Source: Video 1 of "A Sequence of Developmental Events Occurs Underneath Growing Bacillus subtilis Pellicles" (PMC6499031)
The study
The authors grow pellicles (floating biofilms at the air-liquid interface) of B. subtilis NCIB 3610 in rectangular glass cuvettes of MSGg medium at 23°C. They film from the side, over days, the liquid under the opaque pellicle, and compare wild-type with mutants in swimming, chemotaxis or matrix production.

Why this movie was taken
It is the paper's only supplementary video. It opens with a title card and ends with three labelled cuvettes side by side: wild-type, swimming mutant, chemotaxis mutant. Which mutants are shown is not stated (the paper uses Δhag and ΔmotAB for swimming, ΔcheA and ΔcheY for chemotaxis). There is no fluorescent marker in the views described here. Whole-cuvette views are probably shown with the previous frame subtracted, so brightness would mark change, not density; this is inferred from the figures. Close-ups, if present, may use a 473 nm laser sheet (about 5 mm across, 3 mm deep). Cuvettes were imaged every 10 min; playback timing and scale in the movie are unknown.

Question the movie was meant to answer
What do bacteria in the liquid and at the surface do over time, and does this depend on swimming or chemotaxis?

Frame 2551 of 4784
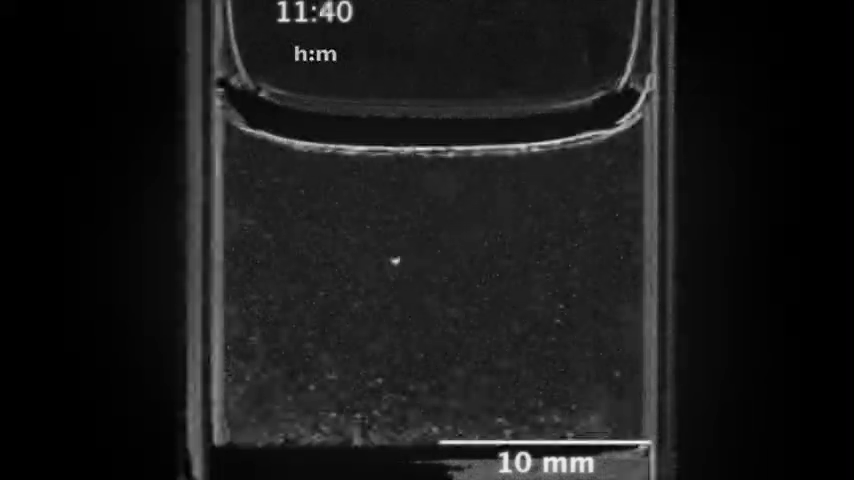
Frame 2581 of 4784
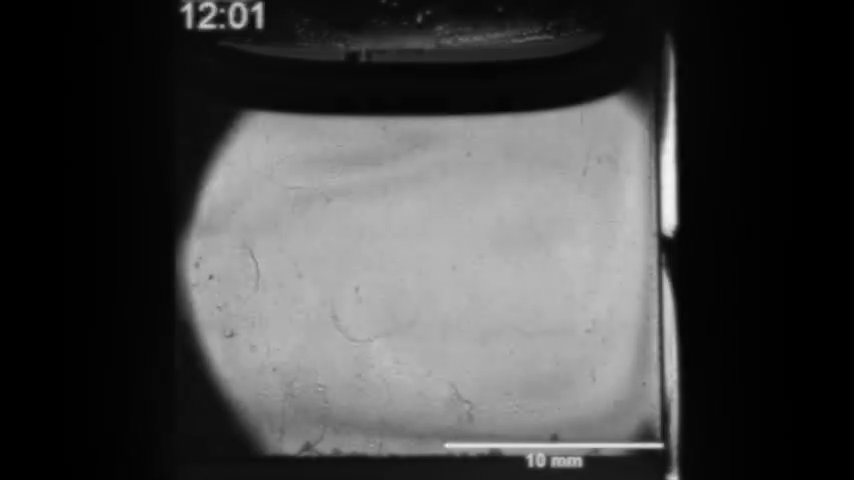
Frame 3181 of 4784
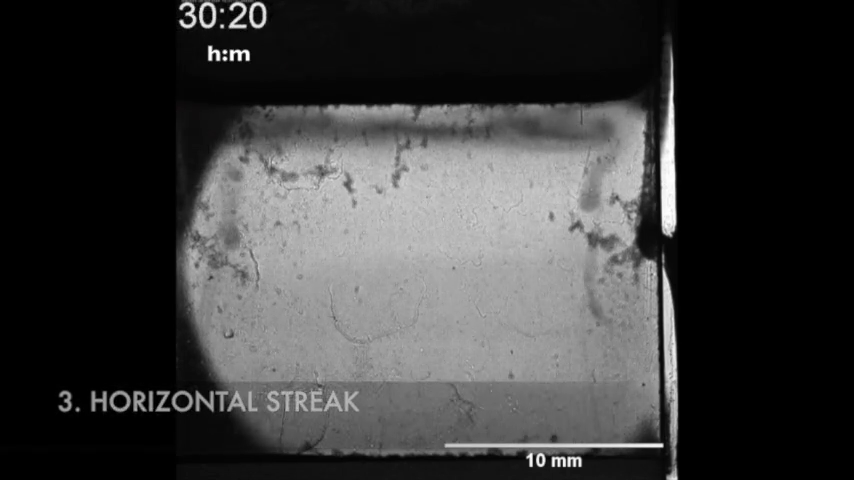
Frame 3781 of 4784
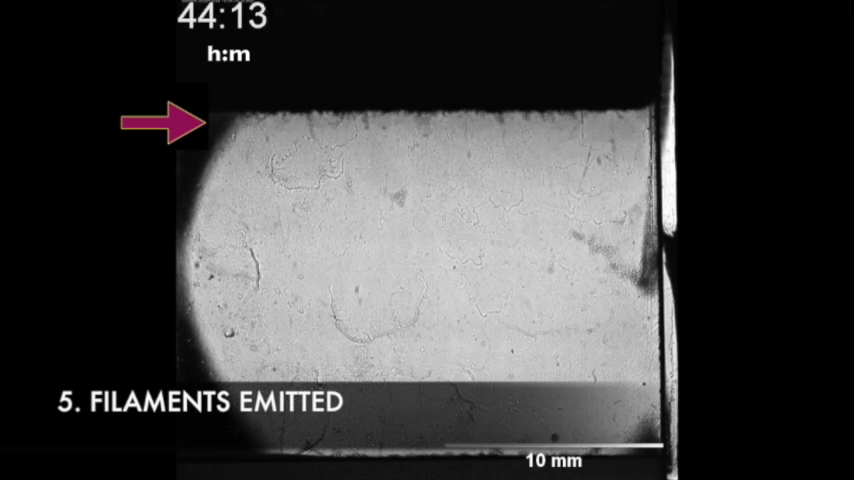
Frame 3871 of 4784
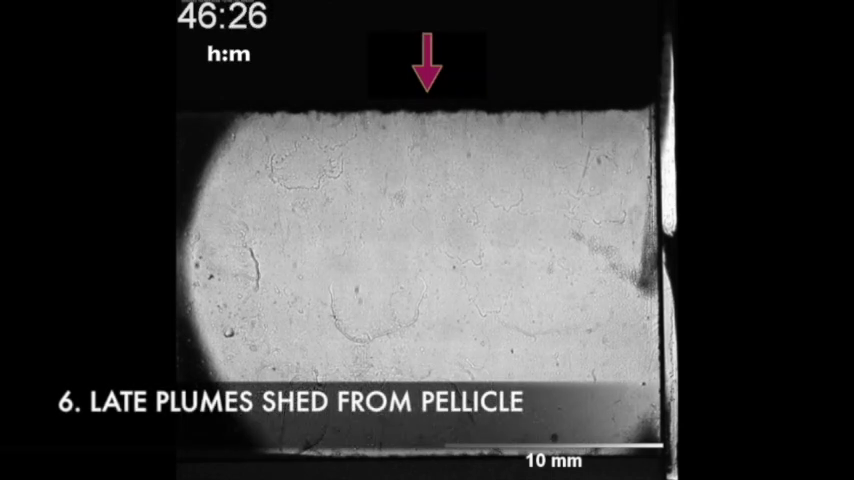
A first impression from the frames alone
Clear zone under the band has a turbid lower edge that deepens, then stalls. Frames: as the band forms, the liquid below it clears down to a domed turbid edge near 4 mm. The edge deepens to nearly 7 mm by about 29 h, then stalls and fades. Inference: sinking alone should continue, and single cells should settle more slowly than this. The edge may mark the depth from which swimmers can still climb, with oxygen-starved immotile cells stranded below. The stall would then record a limit in oxygen, energy or sensing. Sinking chains or residual circulation are alternatives.

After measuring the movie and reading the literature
Clear layer opens under the swimming bacterial band
In one filmed culture, the liquid beneath a band of bacteria under the floating film cleared to about 4-6 mm deep within about an hour and a half, and the edge of the cloudy liquid below then crept down ever more slowly without clearly stopping.

What is missing comes first. This is one cuvette (1 of 1), with no replicate movie, no oxygen measurement, no single-cell view and no mutant filmed the same way. The edge is seen; its cause is not tested.

At about 26.5 h the rolling streaks of B. subtilis give way to a dense horizontal band just under the pellicle. The liquid beneath clears, and a domed cloudy edge appears about 4 mm down. I confirm this in raw frames and in three of three column blocks. Illumination outside the liquid is stable.

The opening takes under an hour, too fast for single cells sinking at the authors' 0.8 mm/h. Summed over the blocks, the band gains about as much absorbance (1.14) as the clear zone loses (1.29). Swimming and chemotaxis mutants form no band, and their four kymographs lack an early wedge. Climbing cells are the likely main cause. However, the middle block first gained cloud below the edge, and the edge heaved by up to 1.6 mm within a quarter of an hour, so the dying roll also moved cells.

The reported stall is really a slowing. I tracked the edge with 21 definitions (three blocks, seven levels). All 21 still deepened at 30-32 h, but 16 of 21 were slower than before 30 h. My first draft called the creep steady; that held only for one level in one block and is withdrawn. Fixed-level rates, 0.38-0.72 mm/h, are somewhat below the settling speed of a single cell. Steady sinking alone does not explain the slowing, and the lower layer fades throughout its depth.

Oxygen-starved cells stranded below remain possible. For it, the edge stayed 1.8-2.0 mm wide for two hours, though it later broadened to 3.8 mm. In confined E. coli, measured oxygen loss creates a comparable boundary. Against a simple reading, a clear front also descends in non-motile delta-hag, later and to the bottom.

The source text does not describe the edge and credits the density drop to top plumes. Fig. 5a plots it as an unremarked wedge. The other main figures and S1-S5 do not show it. In this cuvette the upper liquid clears before the main plumes, so plumes are not the only cause of clearing there. The feature is real and under-described, but of a known kind, and the pixels cannot tell which mechanism sets its depth.

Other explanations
A. First reader's version: the edge is the depth from which swimmers can still climb, oxygen-starved immotile cells are stranded below, and the slowing records a limit. About 20% for the whole claim. For: fast clearing; real slowing (16 of 21); constant edge width for about 2 h, narrower than free random swimming should leave (inference from a usual diffusivity of hundreds of um2/s); published oxygen-set motile/immotile boundaries. Against: no full stall (21 of 21 still deepen); the edge later widens; nothing measures oxygen or swimming. An untuned 1D model gave a decelerating front that went too deep (9-12 mm in 2-3 h) without a stall; it ignored pellicle uptake and so decides nothing.
B. Leftover circulation or layering after the last roll as the main cause: about 25%. For: the edge opens out of streaks, is domed, heaves, and the middle block first gained cloud below. Against: low-zone frame differences fell from 15-43 to 4-7 (x1000) by 27.8-31.9 h, yet the edge lasted about 4 h more; the cleared material appears in the band in 2 of 3 blocks.
C. Sinking chains or aggregates: about 5%. For: non-motile delta-hag also shows a descending clear front, about 2.3 mm/h by my eye reading of Fig. 5b, at 44-50 h. Against: some 15 h later, to the bottom, no band. This weakens any claim that a descending edge needs swimming.
D. Lighting, caption or splice artefact: rejected (stable outside strip, 3 of 3 blocks, edge above the caption bar).

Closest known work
Nearest opened: PMC12541401 (keyword passages). Confined motile E. coli split into an immotile anoxic core and a more dilute motile shell, with oxygen measured. Same: sharp boundary between depleted and dense zones, cells also gathering at the air interface. Differs: E. coli, much denser, sub-mm shell, no pellicle. What is left as new: only that a similar-looking boundary appears at mm scale under a growing B. subtilis pellicle before the main plumes; the shared mechanism is untested.
PMC9005697 (passages): B. subtilis PS-216 pellicle cultures; cells redistribute in the water column, live to the surface, dead to the bottom. Same setting and partition; no moving edge in the passages read.
PMC12806025 (passages): B. subtilis bioconvection in 0.5 mm chambers, lost in a non-chemotactic mutant. No depletion edge in the passages read.
PMC5884953 (passages): pre-pellicle vortices, absent in motility and chemotaxis mutants; no clear zone in the passages read.
PMC548973 and PMC11754595: not in the open collection, not read. Hillesdon et al. 1995, cited by the source, I recall as treating a cell-rich top, depleted layer and oxygen-starved cells below; from memory, a lead only.

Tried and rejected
My first draft said the edge keeps a steady 0.7 mm/h at fixed absorbance; that was the 0.13 level in the middle block only. The 21-definition test gave lower rates and real slowing, so I withdrew 'steady' and lowered the settling account. Midpoint fits before 27.2 h hit their bounds because of streaks; level crossings were used instead. Exponential depth fit had the lowest BIC (-107.7; square-root -99.1; linear -91.5): this favours slowing, but only for the midpoint definition. The 0.25 relative level in the left block moved up before 30 h (-0.16 mm/h). The right block's later band integral (0.98 by 29.3 h) exceeds the cleared loss, so band absorbance is not a strict mass measure. Toy oxygen model: guessed parameters, front too fast. Bottom 3.5 mm is under the caption bar and was not measured. One script failed on import.

